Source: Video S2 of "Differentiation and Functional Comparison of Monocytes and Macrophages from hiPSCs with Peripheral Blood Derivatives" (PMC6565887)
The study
The authors set up a 15-day, serum-free protocol to make monocytes, and from them macrophages, from human induced pluripotent stem cells (hiPSCs), and compare these with cells from peripheral blood.

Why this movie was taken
It is part of the basic description of the protocol. It films a living culture of hiPSC line LU83 (reprogrammed from blood erythroblasts) from day 6 to day 8 of differentiation. Cells were seeded on Matrigel, given mesoderm-inducing factors on days 0-2, then VEGF, bFGF, SCF and SB431542 to direct them towards endothelium. From day 5 the medium contained VEGF, bFGF, SCF, IL-6, IL-3 and TPO, and was refreshed on day 7. Single panel, greyscale transmitted light (looks like phase contrast; the mode is not stated), with no fluorescent marker. One frame every 16 min, about 48 h in total, played at 15 frames/s; no clock printed. Scale bar 100 µm.

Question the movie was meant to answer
How do the shape, number, attachment and behaviour of the cells in the culture change, if at all, over these two days?

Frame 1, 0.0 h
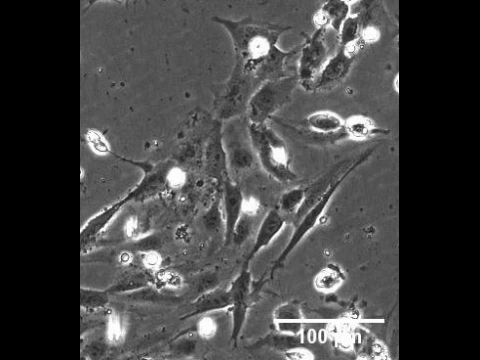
This culture is a human iPSC-derived mesodermal layer on day 6, one day after its medium changed from endothelium-directing factors to blood-forming cytokines. In the embryo and in similar cultures, some endothelial cells, called haemogenic endothelium, turn into blood progenitors: they loosen their junctions and matrix adhesions, round up and come free. SCF, IL-3, IL-6 and TPO should support the progenitors, while VEGF and bFGF sustain the endothelial and stromal cells. The movie asks whether the adherent cells make that change over two days, or simply spread, move and divide.

At the start, adherent cells dominate. Broad, thin cells lie edge to edge in a loose sheet, and spindle cells, one roughly 150 µm long, stretch along its border with tapered ends gripping the Matrigel. Much of the matrix is still bare, so the cells have room to migrate and proliferate.

About a dozen or more compact, refractile cells, many around 15 µm across, sit on or beside the layer; phase contrast makes thick, rounded cells bright. Some could be early blood progenitors, but mitotic, dying or poorly attached cells look the same in a single unlabelled frame. Whether they divide, respread, multiply or disintegrate should help separate these possibilities.

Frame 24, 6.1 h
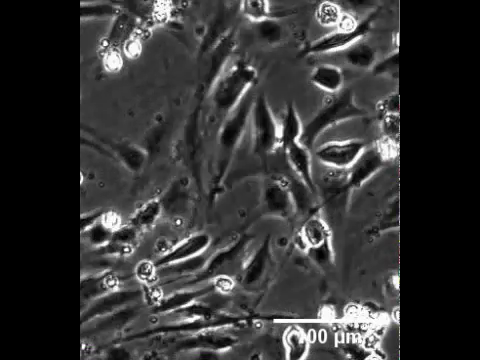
The adherent layer is loosening into individual, motile cells, some already dividing, but has not visibly begun shedding blood cells in quantity. Where broad cells lay edge to edge, most are now narrower, with tapered ends and gaps between them; in the lower layer they have aligned into parallel strands. Contrast rose abruptly at 2.7 h, which exaggerates their edges, but the narrowing had begun before that. The cells are probably polarising their actin and remodelling junctions and adhesions. Loss of SB431542, a TGF-β receptor inhibitor, since day 5 could favour this mesenchymal shape, though haemogenic cells loosening their junctions would look similar.

Some rounded cells answer part of the earlier question. Two neighbours near the right border, both round at 0.5 h, formed a chain of four by 1.1 h that had largely respread into dark, tapered cells by 3.5 h, as after mitosis. Another crossed bare matrix to the long spindle cell by 2.7 h, stretched along it from 3.5 to 4.3 h and was compact again by 4.5 h; a second round cell beside it prevents certain tracking afterwards. Such cells are alive and reversibly adhesive, so roundness alone marks neither death nor blood fate. Refractile cells show no clear net increase.

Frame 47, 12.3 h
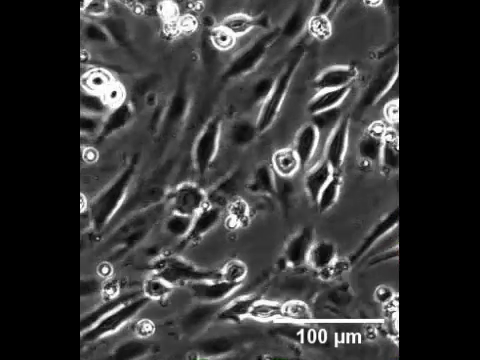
The adherent population is proliferating and colonising free matrix, so some of its round, refractile cells are mitotic rather than emerging blood cells. Near the long lower spindle cell, a flat cell at 8.5 h was a sphere by 9.1 h and two spheres by 9.3 h; by 9.9 h these had become flat, dark cells meeting each other and a neighbour at sharp borders, and by 11.2 h they were triangular or spindle-shaped. Near the top, a single round cell at 9.1 h became a doublet by 9.9 h, and at least one partner had respread by 12.3 h. This fits mitotic rounding, cytokinesis and renewed integrin adhesion, though chromosomes are not resolved.

Migration probably adds to the filling: spindle cells now occupy the largely bare upper-left matrix, and the largest bare patch has shrunk from about 3,600 to 1,100 µm². Granular, irregular refractile bodies persist without respreading and are more likely dying cells or debris. The clump at lower right has largely left the view, so loose material moves or detaches. Sustained release of round progenitors is still not evident.

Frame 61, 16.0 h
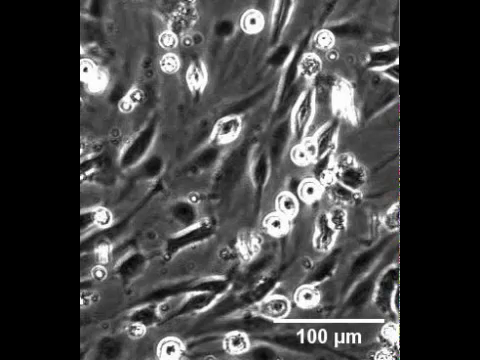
The culture now shows its first convincing shift from spread to round, loosely attached cells, which could be the start of blood-cell emergence. Smooth, refractile cells have roughly doubled, from about five to ten or more, mostly among the compact spindles right of centre. There, one round cell beside oval neighbours became a row of three by 13.6 h. The row held for over an hour, longer than a typical division doublet would stay round, then separated by 15.5 h. An oval cell between two of them looked round again at 16.0 h, so these cells still adhere and change shape. Nearer the centre, a spindle cell has been drawing in slowly since about 13 h and is now a bright lens.

Probably they are loosening integrin contacts and tightening cortical actomyosin, as haemogenic endothelium does when it rounds up. Division could add some of them, since newly paired round cells also appear. Without CD34, CD43 or CD45 staining, blood identity remains a guess. A first few were probably lost to the medium: one of a pair at the left edge by 14.1 h, and a sphere left of centre, in place since 12.8 h, between 14.4 and 14.7 h, leaving the flat cell beneath unchanged. Most stay beside the layer, so rounding still exceeds release, while long, flat spindles persist underneath as probable stroma or endothelium.

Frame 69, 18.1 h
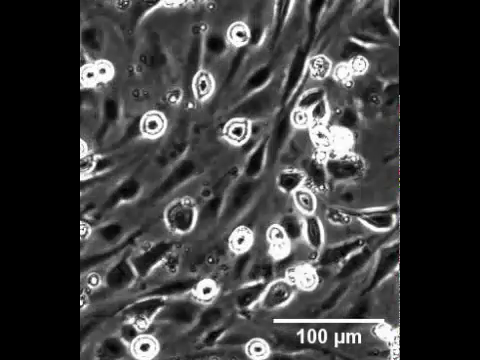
Cell division, rather than blood-cell release, explains much of the rounding in this interval. Of the row of three I read at 16.0 h as possible blood emergence, the uppermost cell was a doublet by 16.8 h, and its apparent daughters were oval and elongated by 17.9 h. The middle cell had become a doublet by then too, so that earlier reading is weakened. Just above, a spindle cell rounded by 16.3 h and split by 16.8 h; its daughters were respreading by 18.1 h. This fits mitotic disassembly of adhesions and cortical stiffening, then renewed integrin grip on Matrigel, though no marker confirms it.

The daughters stay short and refractile, suggesting weaker spreading than the flat cells underneath, and they may be proliferating intermediates. A few round or oval cells, including one near the top, stayed compact for two hours without dividing, making them better candidates for blood commitment. Sustained release is still not evident.

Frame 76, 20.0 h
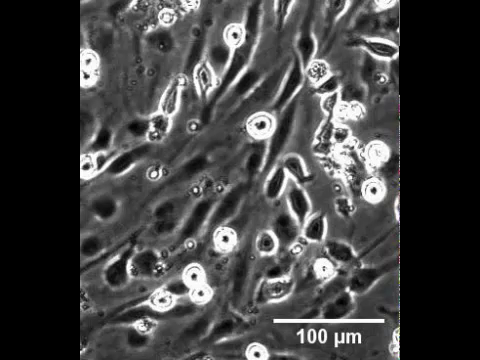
The round population is now splitting into cells that divide and respread, cells that stay round, and a few that leave. Left of centre, a round cell became a doublet by 18.4 h and its daughters were elongating by 19.5 h, a quick return of matrix adhesion. Another, among the lower spindles, split by 18.7 h, but its daughters are still round and paired at 20.0 h. The older pair at the left edge and three single round cells also stayed compact for two hours, longer than most rounded cells seen dividing here. They may have lasting low adhesion, as early blood progenitors would, though delayed mitosis or stress could hold cells round.

The doublet from the middle of the former row lost one partner: a body blurred by motion lay beside it at 19.5 h and was gone by 19.7 h, when a neighbouring pair was also reduced to one. Both losses are probably releases, and the partner that stayed is oval and attached, so daughters of one division can take different paths.

New rounding continues: an elongated cell at the right border apparently contracted into a sphere by 19.5 h. Nearby, dark cells beneath the refractile clump broke into granular, irregular fragments, probably apoptotic blebbing, while one overlying round cell appears to have respread. Division, rounding and death therefore coexist, without clear mass release.

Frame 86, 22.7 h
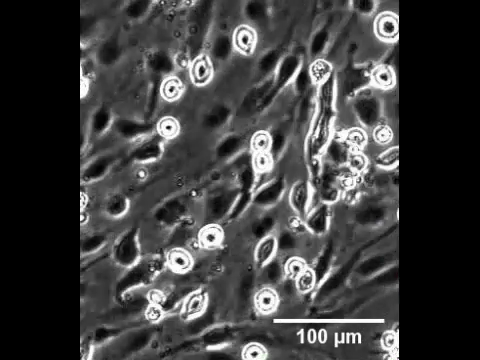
More cells are staying round and weakly attached, although division still supplies some of them. The two daughters left of centre, which I read at 20.0 h as regaining matrix adhesion, had both rounded and separated by 21.9 h and remain compact. That is too soon after dividing for another mitosis to be likely, so they are better candidates for early blood progenitors, probably losing integrin grip while cortical tension rises. Stress could do the same.

Duration and speed of rounding are weak criteria, though. The large central cell was a spindle at 13 h that drew in over about six hours to a sphere; it stayed spherical past 22.1 h, then was a doublet by 22.7 h. Slow rounding can therefore precede a division. Other round cells persist undivided. The pair from the lower spindles has separated, one member round and the other tapering again at 22.7 h, and a granular lower cell had rounded by 21.9 h.

Beside the refractile clump, the dark cells I called fragmenting are at least partly alive: they regrouped into an end-to-end strand about 100 µm long, probably through restored cell-cell contacts. A bright, defocused sphere appeared only briefly at 21.9 h, probably a floating cell, but its source was not seen.

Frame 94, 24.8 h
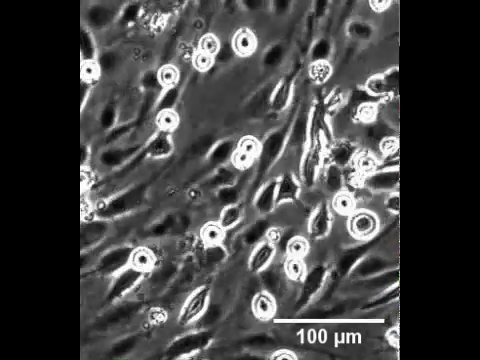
The compact, refractile cells are themselves proliferating, and their daughters often do not respread. The large central cell that had split by 22.7 h is still a round pair two hours later. Earlier daughters commonly flattened within an hour or so, so integrin re-engagement on Matrigel is probably delayed or weakened, as expected of early blood progenitors, though stress remains possible. The delay is not uniform: of the separated pair from the lower spindles, one member is still round but the other has become a spindle. In a younger pair to its right, one partner tapered around 23 h and was round again by 24.0 h. Several single round cells also persist, many touching spindle cells, so attachment is weak but not clearly lost.

Rounding is still partly mitotic. An oval-to-spindle refractile cell in the upper left shortened to a sphere by 24.3 h and was a doublet by 24.8 h. Below the clump, a broad flat cell apparently became a sphere about 25 µm across between 24.5 and 24.8 h, a speed and size suggesting entry into mitosis.

The strand is loosening: short cells separated from its lower end from about 23.5 h, so its contacts are labile rather than a stable vessel-like cord.

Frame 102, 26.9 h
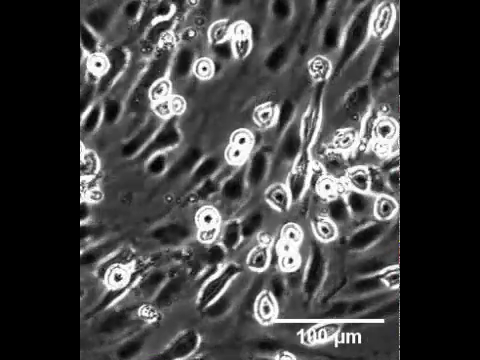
The compact cells keep two sources: division, and gradual retraction of spread cells. The broad cell that rounded by 24.8 h was indeed mitotic: it was cleaving at 25.1 h, and flat cells occupied its place by 25.6 h, so it and its daughters probably restore integrin adhesion quickly.

The refractile cells behave less uniformly. The central pair is still round about four hours after splitting. The round cell near the top was a doublet by 25.6 h, but by 26.7 h only one daughter stayed a sphere; its sister had elongated and darkened beneath it. In the neighbouring pair, too, one partner elongated while the other stayed round, so adhesion differs even between apparent sisters. Left of centre, two round cells met and a third outline lay beside them at 26.9 h, too briefly to call a division. The younger pair among the lower spindles gained a third, by division or arrival.

Meanwhile several spindle and triangular cells beside the strand shortened into ovals and teardrops over one to two hours without dividing. This fits progressive loss of adhesion, possibly early blood emergence, although most still touch the layer.

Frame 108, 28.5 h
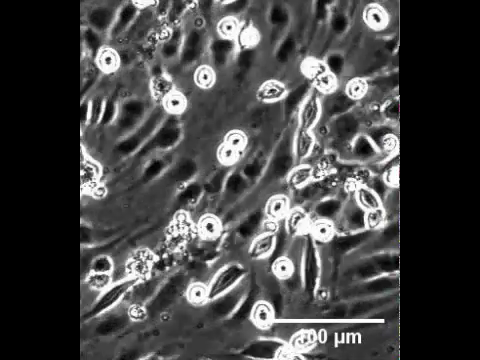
Spread-to-round conversion is now commoner than division, and some round cells are probably losing the substrate altogether, so the number of compact cells stays near twenty. Two teardrops beside and below the strand and the elongated upper-right cell became near-spherical without visibly dividing. This supports gradual adhesion loss, as expected of emerging blood progenitors, although a later mitosis is not excluded. The bottom oval also became a sphere, but it had been one at 21.9-24.0 h, so its grip fluctuates rather than falling steadily. The trio among the lower spindles came apart and one member sits alone, so these cells hold neighbours as loosely as matrix. The central pair is still round about six hours after splitting.

A round cell beside the strand turned bright and blurred at 27.5 h and was gone by 27.7 h, probably lifting off, though fragmentation is possible. The strand itself shortened into two lens-shaped cells, its lowest portion separating by 28.0 h.

Death also rose: granular, blebbed clusters, probably apoptotic, appeared at lower left from 27.7 h.

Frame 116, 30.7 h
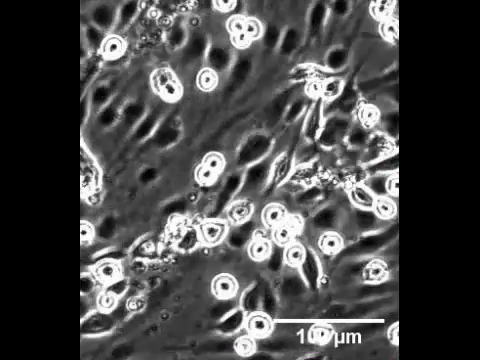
Round cells are accumulating as both loose aggregates and motile individuals, rising from about twenty to over thirty, while some refractile cells still regain the matrix, which tempers my claim that conversion is the commoner change. Near the top, three cells have drawn together into a compact trio by 29.3 h. No division made it: the flattened daughter of the 25.6 h split rounded up again beside its sister, and the once-elongated partner from the neighbouring pair, now also round, joined them. Cells from at least two mothers can therefore adhere to each other. The central pair is still round eight hours after splitting and has shifted about 25 µm together, so it is viable but barely anchored, as early blood progenitors might be.

Beside the strand, a round cell elongated at 29.6 h and re-rounded by 29.9 h as it moved, probably crawling with transient adhesions. Conversely, a lens-shaped cell and a clump member stretched into spindles, and the strand's cells slid apart. Rounding continues: the lower spindle shortened gradually, then became a sphere between 30.4 and 30.7 h, so mitotic entry is possible.

The round cell beside that spindle was gone within one frame at 29.3 h, when a defocused bright body lay near the lower edge; another such body appeared at 28.8 h. Detachment therefore probably continues.

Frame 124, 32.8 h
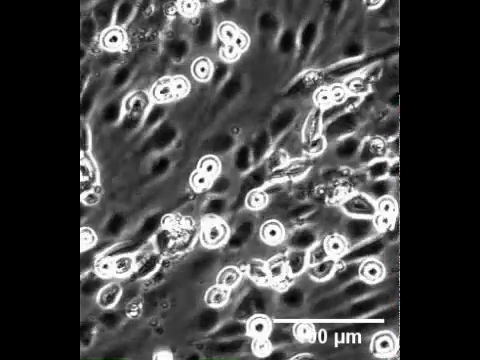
Several round cells regain the matrix in this interval, so hours of low adhesion do not commit a cell to blood. Right of centre, the aggregate I took as accumulating round cells flattened between 30.9 and 32.0 h: several members became dark, polygonal cells sharing borders, while one stayed spherical and was isolated by 32.5 h. Those spreading probably re-engaged integrins and spread actin-rich edges; their neighbour may retain low adhesion or be at another cell-cycle stage.

Division still feeds the compact population. The single sphere below the aggregate split by 30.9 h; its daughters stretched into ovals, then shortened without fully flattening. A lower-left sphere was a doublet by 32.5 h. The lens-shaped cell near the strand apparently rounded by 31.5 h and split soon after.

The central pair, still round ten hours after splitting, and the upper trio remain stronger blood-progenitor candidates, though unmarked. A blurred body at 31.5 h was probably floating, its origin unseen.

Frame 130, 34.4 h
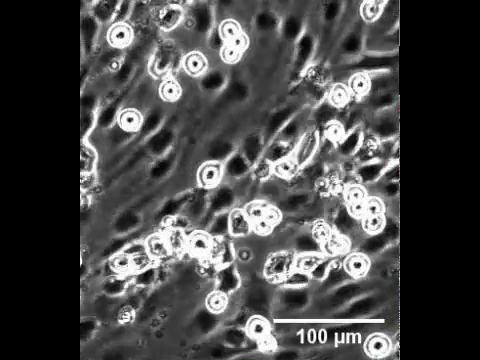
Release of round cells continues, and here two probable departures can be followed. One partner of the central pair, compact for about 11 hours after splitting, went bright and out of focus at 33.9 h and was gone by 34.1 h. It descends from a spindle cell that drew in slowly, rounded and divided, so this one lineage runs from spread cell to lost round cell. Its sister remains, slightly teardrop-shaped against the layer. A sphere at the lower edge shifted beside the round pair there, blurred, and vanished over the same interval. This fits final loss of weak matrix and cell contacts, as expected of released blood progenitors, though dying or mitotic cells can float too.

Division continues to feed the compact population. The lens-shaped cell near the right border rounded by 33.9 h and was a doublet by 34.4 h, making a cluster of four with the existing pair. The isolated sphere right of centre was a doublet by 33.9 h; a third cell of unclear origin then joined it. An adjacent spindle shortened against this group, so aggregates also form by crawling. The upper trio stayed compact.

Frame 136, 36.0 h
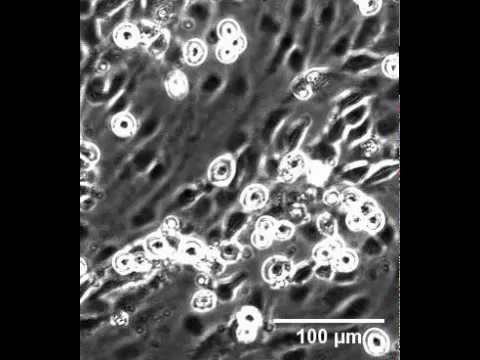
Attachment and release remain in two-way exchange, with rounding slightly ahead right of centre. The spindle that had shortened against the aggregate there stretched again at 34.7 h, then contracted into a sphere by 35.5 h and has stayed compact, without visibly dividing. Another cell crawled over to the remaining doublet to make a new trio, so the aggregate reforms from different members.

Above it, a round cell became bright and defocused from 35.5 h, and a very bright body still touches its neighbours at 36.0 h. It is probably rising off the layer on a last contact, an intermediate step before release. A round cell in the upper left also brightened.

Near the right border, one partner of a round pair flattened by 34.9 h. A large sphere just below it gave way to two adjoining flat cells by 36.0 h, probably mitosis with rapid respreading. The surviving central sister is broader and tethered, so its partner's loss did not predict its own.

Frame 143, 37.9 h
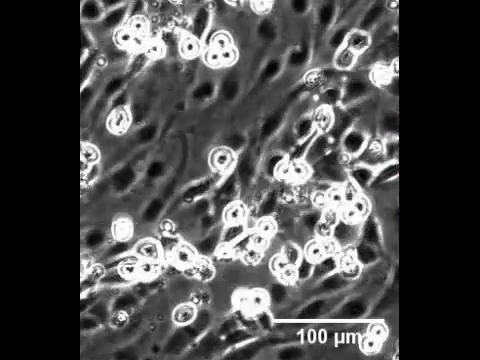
Loss of attachment is clearly reversible at first, while final release is abrupt. The very bright cell right of centre that I read as rising toward release at 36.0 h probably resettled: two sharp round cells lay there by 36.3 h, moved apart by 37.3 h and touched again by 37.9 h. A round cell in the upper left likewise went in and out of focus but stayed. In contrast, the brightened cell between it and the upper trio was sharp at 37.6 h and gone by 37.9 h, probably released as its last weak contacts failed. Near the left lower aggregate a sphere arrived by 37.6 h, probably drifting in, so loose cells are being exchanged.

Division adds compact cells: the lower-right sphere became a doublet by 37.9 h. Above the fluctuating pair, a spindle contracted into an oval body trailing a long tether, consistent with actomyosin contraction outrunning adhesion disassembly. Nearby cells broadened instead, and the upper trio stayed compact.

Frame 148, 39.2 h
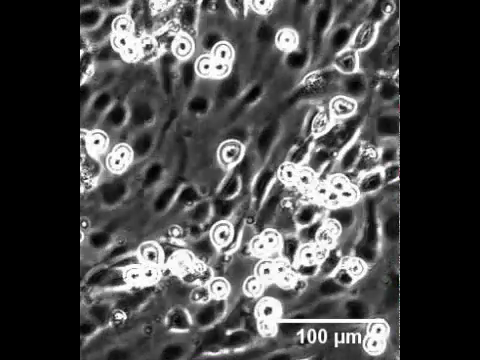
Round cells now behave as a mobile, partly floating population, yet others around them still return to the matrix. The sphere that had landed near the left lower aggregate was gone by 38.4 h, supporting exchange with the medium. Near the right border, a bright cell shifted, blurred at 38.9 h and had left by 39.2 h, probably released. A sharp sphere then appeared at upper centre over a spindle that stayed flat, so it more likely settled there than rounded up locally; whether it is the same cell is unknown.

Division adds compact cells: the upper-left oval became a doublet by 38.4 h, and its daughters moved apart without flattening. Right of centre, the fluctuating pair joined the neighbouring clump, probably through cell-cell adhesion and crawling. Conversely, the lower oval spread into a triangle and the upper-right pair became spindle and triangular, suggesting renewed integrin grip. The upper trio stays compact, and the surviving central sister remains tethered.

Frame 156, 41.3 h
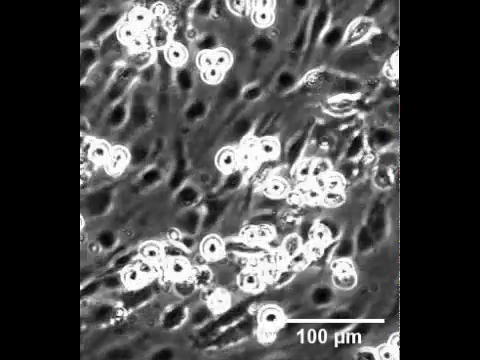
Loose round cells are now settling and joining others as well as leaving, so the centre of the layer gains compact cells faster than local rounding or division alone would explain. The sphere that had settled at upper centre was gone by 39.5 h. Meanwhile a defocused body appeared beside the surviving central sister and a sharp round cell lay there by 40.0 h, with another just above. These probably landed from the medium, and with crawling neighbours they formed a cluster by 41.3 h, implying cell-cell adhesion that outlasts weak matrix grip. The sister itself is still spherical, but its tether is no longer evident.

Right of centre, one cell in the clump had become two by 40.3 h, though a floating cell nearby at 40.0 h could have landed there rather than the cell dividing. By 41.1 h both looked darker and broader, and cells in the lower clusters were also flattening, so integrin-based respreading probably continues. Single-field counts therefore no longer measure local production. The upper trio stays compact.

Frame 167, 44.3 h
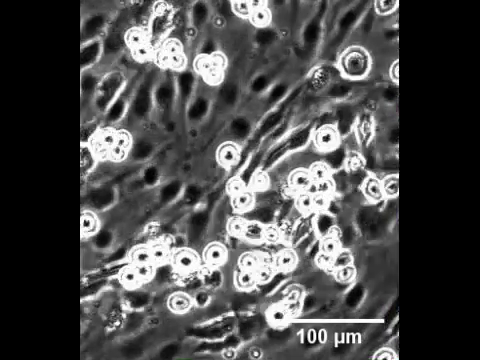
Rounding is prevailing again over respreading, and the round cells are crawling between clusters. Right of centre, the darker cells I read at 41.3 h as respreading became compact again, forming a rosette of about six spheres by 43.7 h, so that flattening was transient. Cell-cell adhesion and cortical tension probably hold such groups together, though loosely: the central cluster dispersed, and one round member apparently travelled about 50 µm to rest on the spindles above the rosette.

Rounding occurs at different speeds. At lower left, the oval that had spread into a triangle by 39.2 h drew in again to near-spherical by 42.7 h and is still undivided, so this is another reversal of adhesion rather than a first step away from the layer. At upper right, a sphere about 25 µm across arose between 43.7 and 44.3 h where only flat cells had been, more like mitotic entry of a stromal or endothelial cell. Speed alone cannot assign fate, because the central cell that rounded slowly around 13-19 h also went on to divide, and actomyosin drives both mitotic and interphase rounding in other cells (PMC10165398).

A lower sphere disappeared after 43.7 h, probably released. The left-edge group gained cells by division or joining; the upper trio stays compact.

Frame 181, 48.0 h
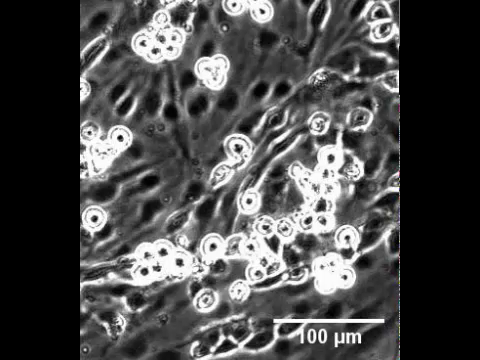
Compact cells are mainly regrouping now, holding each other more firmly than the matrix. Right of centre, the rosette drew out into a chain by 45.6 h; neighbouring clusters joined it, and some cells shifted below to form a tight group by 46.7 h. The two upper-left groups merged into one, and the upper trio never flattened. Labile cell-cell adhesion plus crawling probably drives this. Their number does not clearly rise over the interval.

Adherent cells still cycle separately. The large upper-right sphere had given way to flat cells by 44.8 h, supporting mitotic rounding. Among the bottom spindles, a round doublet at 47.5 h had probably respread into bordered flat cells by 48.0 h.

Across two days, a sparse, spindly layer has filled its matrix and now carries several dozen round, weakly attached cells, from division, local rounding and settling. This fits endothelial-to-haematopoietic transition, but some cells reversed, and blood identity needs CD34, CD43 or CD45.

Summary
On day 6, the mesoderm-derived culture is a sparse layer of broad and spindle-shaped cells with much bare matrix and about a dozen refractile bodies (0 h). By 6 h the sheet had loosened into motile, tapered cells; division, visible from the first hours, and migration then filled nearly all the matrix by about 16-20 h. From about 13-16 h, round, weakly attached cells appeared over the spindles. Some were mitotic and respread within about an hour, but from 20-25 h many daughters stayed compact, and spread cells were also shortening slowly into spheres, some of which later divided. Isolated probable releases began at about 14 h (also 19.5, 27.5 and 34 h), and settling from the medium was evident by 39-40 h. Round cells gathered into clusters (37.9 h) that merged and rearranged until 48 h. Death ran alongside. The likely mechanism is falling integrin grip with rising cortical tension, as in endothelial-to-haematopoietic transition, while a flat, probably stromal or endothelial, layer persists and divides underneath. Cytokines probably support the round cells, but this movie does not test that.

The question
The movie answers the visible part clearly. Shape shifts from broad and spindle-like (0 h) to a mixed culture with many compact spheres (28.5, 37.9 and 48.0 h). Compact, nucleated round cells number about five at 12 h, fifteen at 20 h, twenty at 28.5 h, thirty-five at 30.7-34 h and forty-five to fifty at 44-48 h; crowding makes these approximate. Adherent cells meanwhile fill the matrix (20.0 h). Attachment weakens: spheres crawl, cluster and sometimes leave, as with one central sister at 33.9-34.1 h, but others respread (30.9-32.0 h). The answer is partial on rates and origin, because cells enter and leave the field, and it cannot establish identity: nothing here marks monocytes, progenitors or endothelium. Without a comparison culture, the cytokines' effect is also unproven.

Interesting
First, low adhesion may be set around division. Flat cells' daughters usually respread quickly, whereas many refractile cells' daughters stayed round for hours. The clearest lineage is the central cell: a spindle at 13 h, a sphere by 19 h, two round daughters at 22.7 h, one lost at 34 h. It was already rounding before it divided, so division may release or multiply cells that are already changing. In other human pluripotent cultures, blocking the cell cycle prevented blood formation from haemogenic endothelium (PMC7329542). Moderate confidence; track lineages with a RUNX1 or CD43 reporter and block mitosis.

Second, rounding is reversible. An aggregate flattened at 30.9-32.0 h, and cells right of centre darkened at 41 h, then re-rounded by 43.7 h. Early progenitors may hover between states, or stress may round cells temporarily. I am confident of the behaviour, not the cause; combine live CD144/CD43 staining with integrin-blocking antibodies.

Third, round cells often hold each other more firmly than the matrix: a trio formed by 29.3 h stayed compact to 48 h, and larger clusters merged, though an earlier trio came apart by 28 h. The lasting trio joined two sisters to a cell from a neighbouring division, so cohesion does not require one immediate mother; a shared niche or general stickiness is likelier. Moderate confidence; test with multicolour clonal labels and by blocking cadherins or integrins.

